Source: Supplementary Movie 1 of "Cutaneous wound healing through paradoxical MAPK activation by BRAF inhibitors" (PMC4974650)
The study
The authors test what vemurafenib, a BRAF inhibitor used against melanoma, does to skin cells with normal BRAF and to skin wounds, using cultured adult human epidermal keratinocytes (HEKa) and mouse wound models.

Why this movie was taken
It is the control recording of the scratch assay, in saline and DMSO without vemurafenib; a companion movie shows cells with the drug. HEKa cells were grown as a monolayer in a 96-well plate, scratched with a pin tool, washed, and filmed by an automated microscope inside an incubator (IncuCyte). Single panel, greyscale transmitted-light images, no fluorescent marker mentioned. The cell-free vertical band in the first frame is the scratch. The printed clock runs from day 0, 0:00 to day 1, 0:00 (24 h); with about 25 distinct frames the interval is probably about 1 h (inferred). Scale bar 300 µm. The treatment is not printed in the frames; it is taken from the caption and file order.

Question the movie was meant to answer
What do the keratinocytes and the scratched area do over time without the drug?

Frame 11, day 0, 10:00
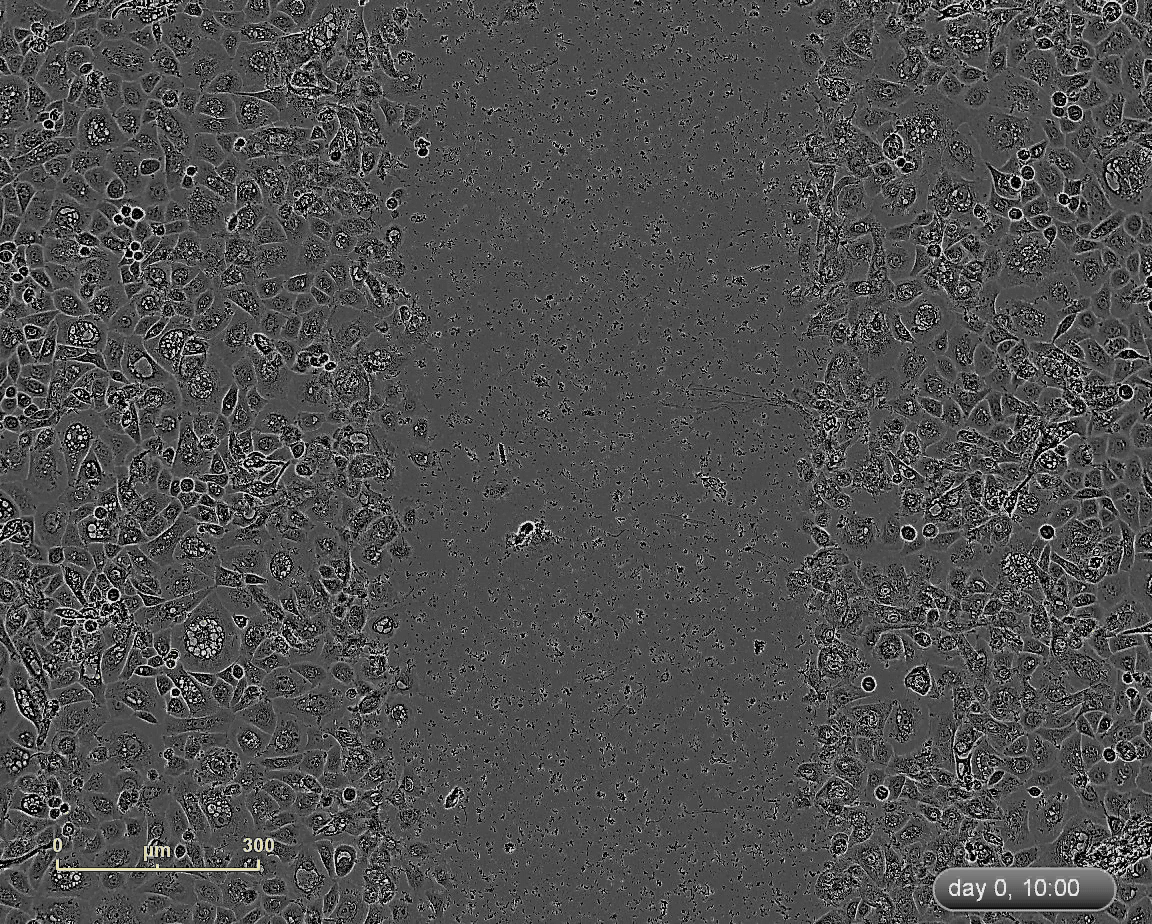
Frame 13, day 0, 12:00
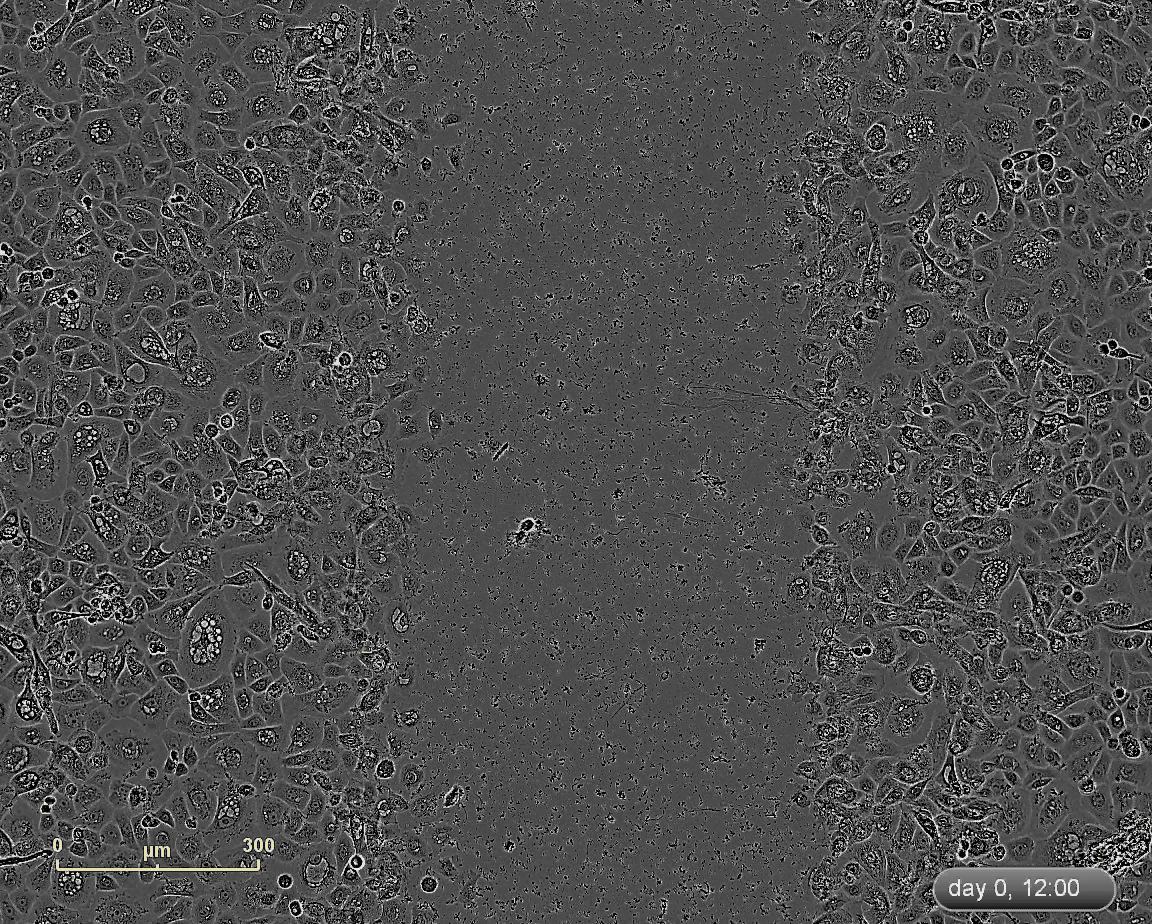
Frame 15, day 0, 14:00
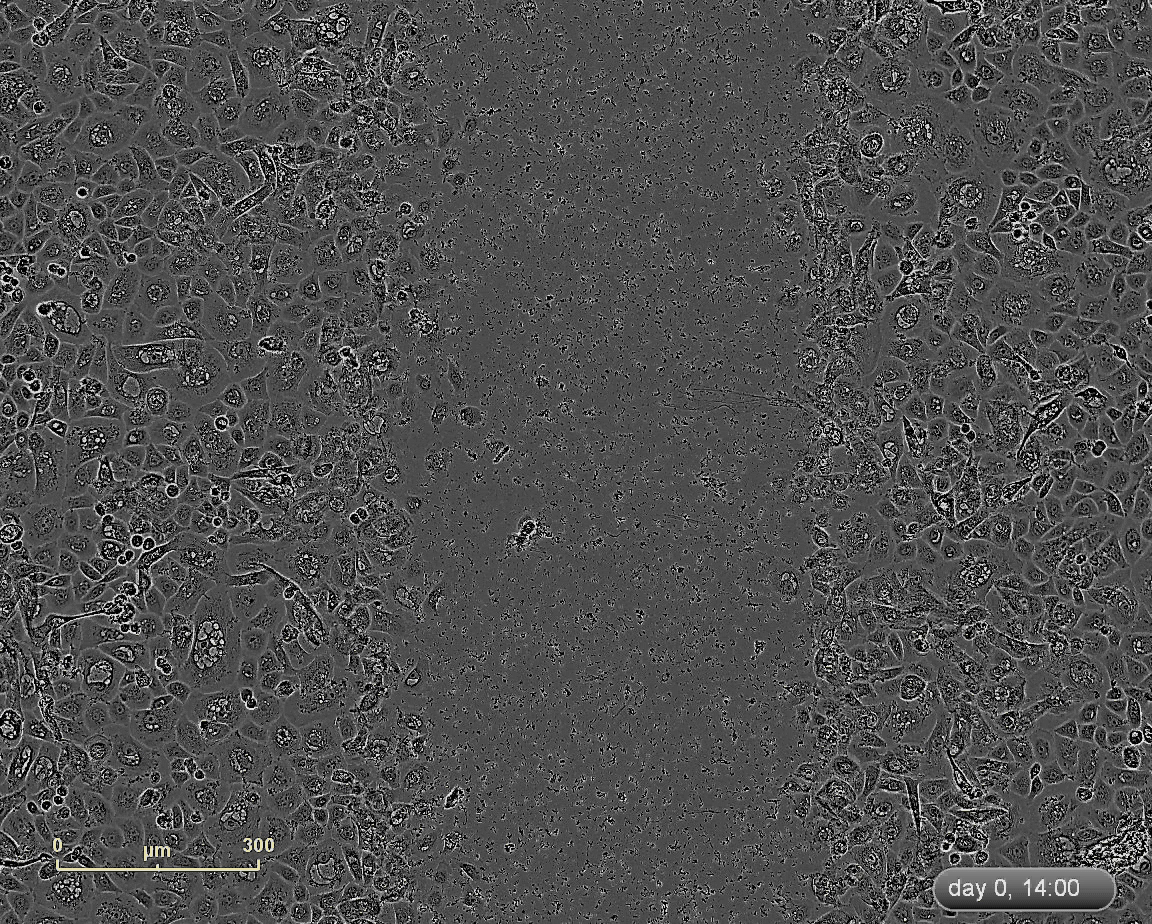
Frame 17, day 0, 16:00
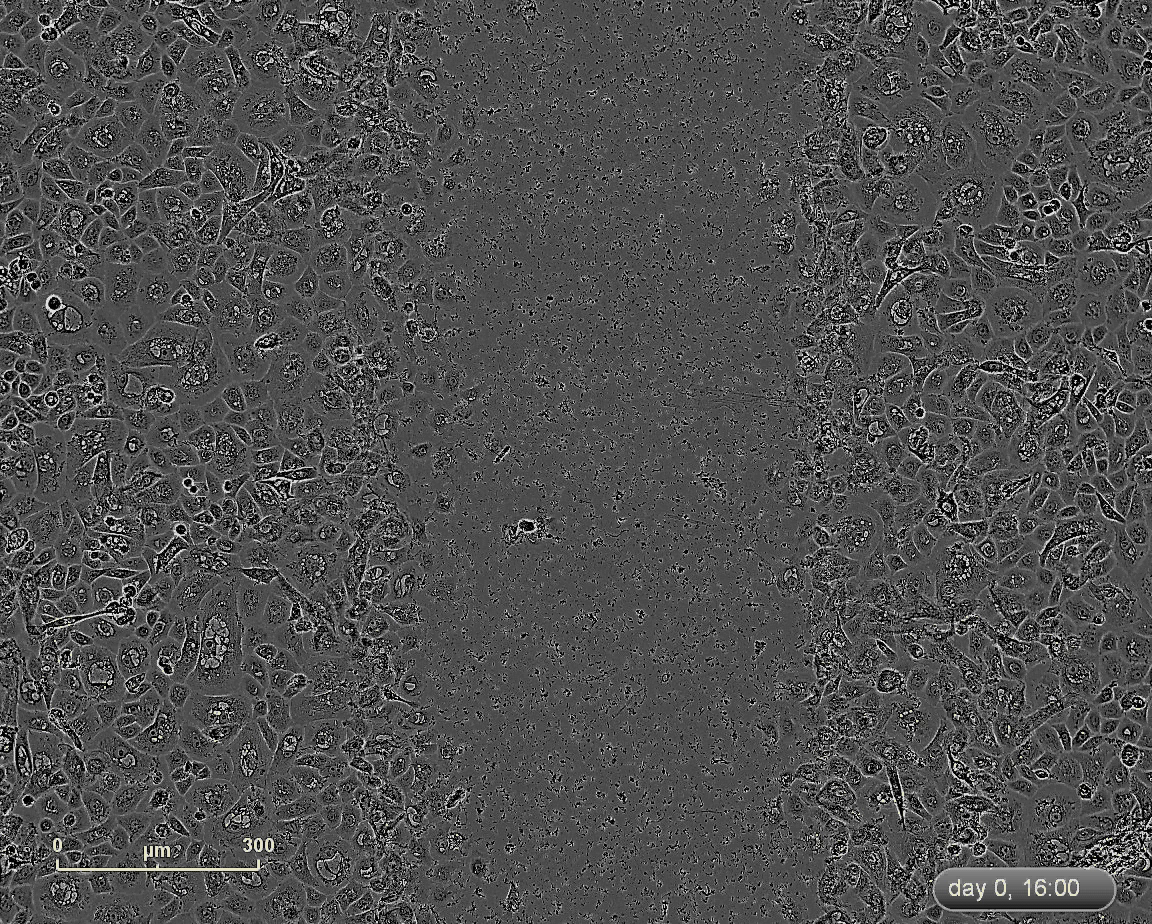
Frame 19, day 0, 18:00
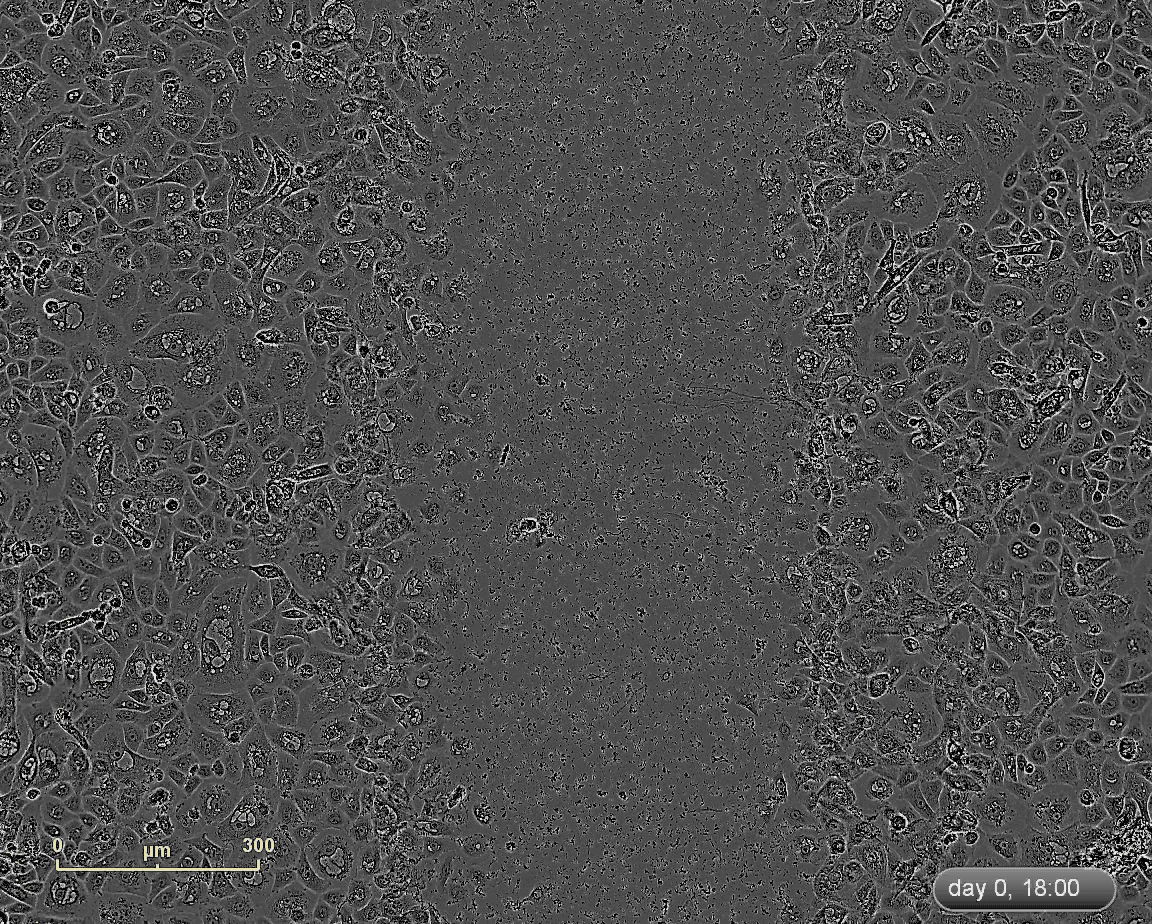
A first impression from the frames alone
A granular band stays near the original cut while flatter cells appear ahead of it. Seen: from about 10:00 a strip of strongly granular, clumped cells remains close to the starting line on both sides. Cells further into the gap are faint, flat and less granular. The band moves little even as the front advances by tens of µm. Inference: the original edge cells may be damaged, loaded with particles or firmly anchored, so that the advance is made partly by submarginal cells passing between or beneath them. This could explain why the right margin, with its more conspicuous band, lagged. Alternatively, leading cells may simply look less granular because they are thinner.

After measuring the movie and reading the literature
Some wound-edge skin cells stay as others pass
In one untreated scratch of human skin cells, a granular strip builds up at the cut, and on the right side at least 13 of 29 first-row cells stay put for ten hours while flatter cells appear ahead of them.

The cause the first reader proposed could not be tested: there is no lineage label, viability dye or differentiation marker. One available test went against it. If stationary edge cells made the granular strip, rows with more persistent cells should later be more granular; they are not (rho -0.10 to 0.00 on the right, n=30). The left side, where edge patches do not persist, still forms a strip.

The strip itself is real. Measured within each frame, fine texture at the right cut rises to about 1.3 times that of the monolayer by 14 h and stays there; the left reaches 1.25. The right peak shifts only about 21 µm in 24 h. The left peak moves about 61 µm, so "moves little" holds only for the right.

Separately, part of the right first row does not move. Scored by eye, unblinded, 13 of 29 first-row cells are recognisable in place at frame 11, 3 moved and 13 are unclear. Patch matching agrees: frame 2 patches are recovered after eight hours in 27% of right-edge windows, 0-6% of monolayer windows and 0% at the left edge. A caution is that the gap, full of stuck particles, also gives 19-35%. The left row was not counted, though one large left cell clearly stays.

Flatter cells appear ahead of these standing cells. Two were followed, from frames 7 and 8. Neither could be traced to its origin at one-hour sampling, so passage from between or beneath is inferred. For the left, and for the unclear right cells, ordinary spreading of edge cells remains a good account.

The granularity is more simply explained by particles retained at the cut, plus overlapping cells. Specks in the counted gap area rise from 98 to 2,670, while the vemurafenib gap is nearly clean as long as it is open. That is a caution for comparing these two wells, although the paper's plot has n=6.

With vemurafenib, granular clumps are passed in the first hours but no lasting strip forms. Drug, motility and particles all differ, and the patch measure had no working positive case there, so it settles nothing.

The paper's scratch text, Methods, Fig. 1 and Supplementary Figs 2-3 do not mention any of this. The nearest opened work, PMC7723264, shows basal keratinocytes bypassing immobile obstacles and passive larger cells. What is left as new is modest: a one-sided count in one well. Photoconversion and a viability dye would decide it.

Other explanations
1. Leading cells are first-row cells that thinned. Against for 13 of 29 right cells still at the cut; open for the 3 that moved and 13 unclear. For: left persistence is 0 by f10. About 25% for the right front, 60% for the left.
2. Particles/debris held at the cut make the band. For: specks rise 98 to 2,670 in the counted gap area; straight remnants at the cut; band and persistence uncorrelated; left band without persistent patches. Against as sole cause: specks also fill the gap, where texture stays below the band (23.7 vs 40-42 at f25). Contributor 70%, alone 20%.
3. Cell overlap/piling: overlapping outlines near (830,660) at f17-f21. Contributor 50%; not measured.
4. Stationary debris or the boundary gives false persistence. For: the gap itself persists at 0.19-0.35 by f10, equal to the right edge 0.27. Against: left edge is a matched low control, frame 2 holds few particles, and nuclei are recognisable by eye. 10%.
5. Focus/contrast artefact: under 5%; ratios are within-frame.

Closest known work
Nearest opened: PMC7723264 (passages), intravital mouse scratch wounds. Same: small basal keratinocytes move individually and bypass immobile hair follicles; bigger suprabasal cells are passive. Different: leading-edge basal cells drive closure there; here the things passed are first-row wound-edge cells in vitro.
PMC3167843 (passages): live/dead staining shows latent death hours after a classical scratch; lysate or ROS inhibits movement. Same: scratching harms cells. Different: no intact stationary row overtaken in the passages read.
PMC8064576 (abstract passage): scratch vs barrier removal in endothelium; no edge band in what was read.
Openings only: PMC10620158, PMC11023636, PMC5358334. Farooqui & Fenteany 2005, submarginal cryptic lamellipodia, seen only in reference lists.
Left as new: a count in one HEKa well of first-row cells that stay put while others appear ahead, on one side.

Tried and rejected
Row-by-row link between persistence and band texture: tested, no correlation. Vemurafenib patch persistence (0.00 by f4 at both edges) is not used as a negative: bulk and gap are near zero too, so that movie supplied no working positive case. Its cumulative registration failed after closure and was discarded. Its late 'gap' counts are cells, not particles. First NCC script returned nothing, rewritten. The left 20% texture front hit the search limit at f19-f22 and was not used. Particle identity could not be tested. An earlier estimate of 'about 8' stationary cells is replaced by the 13/29 count; cells near (820,520) and (820,537) are removed from it because they shifted about 15 px before f5.

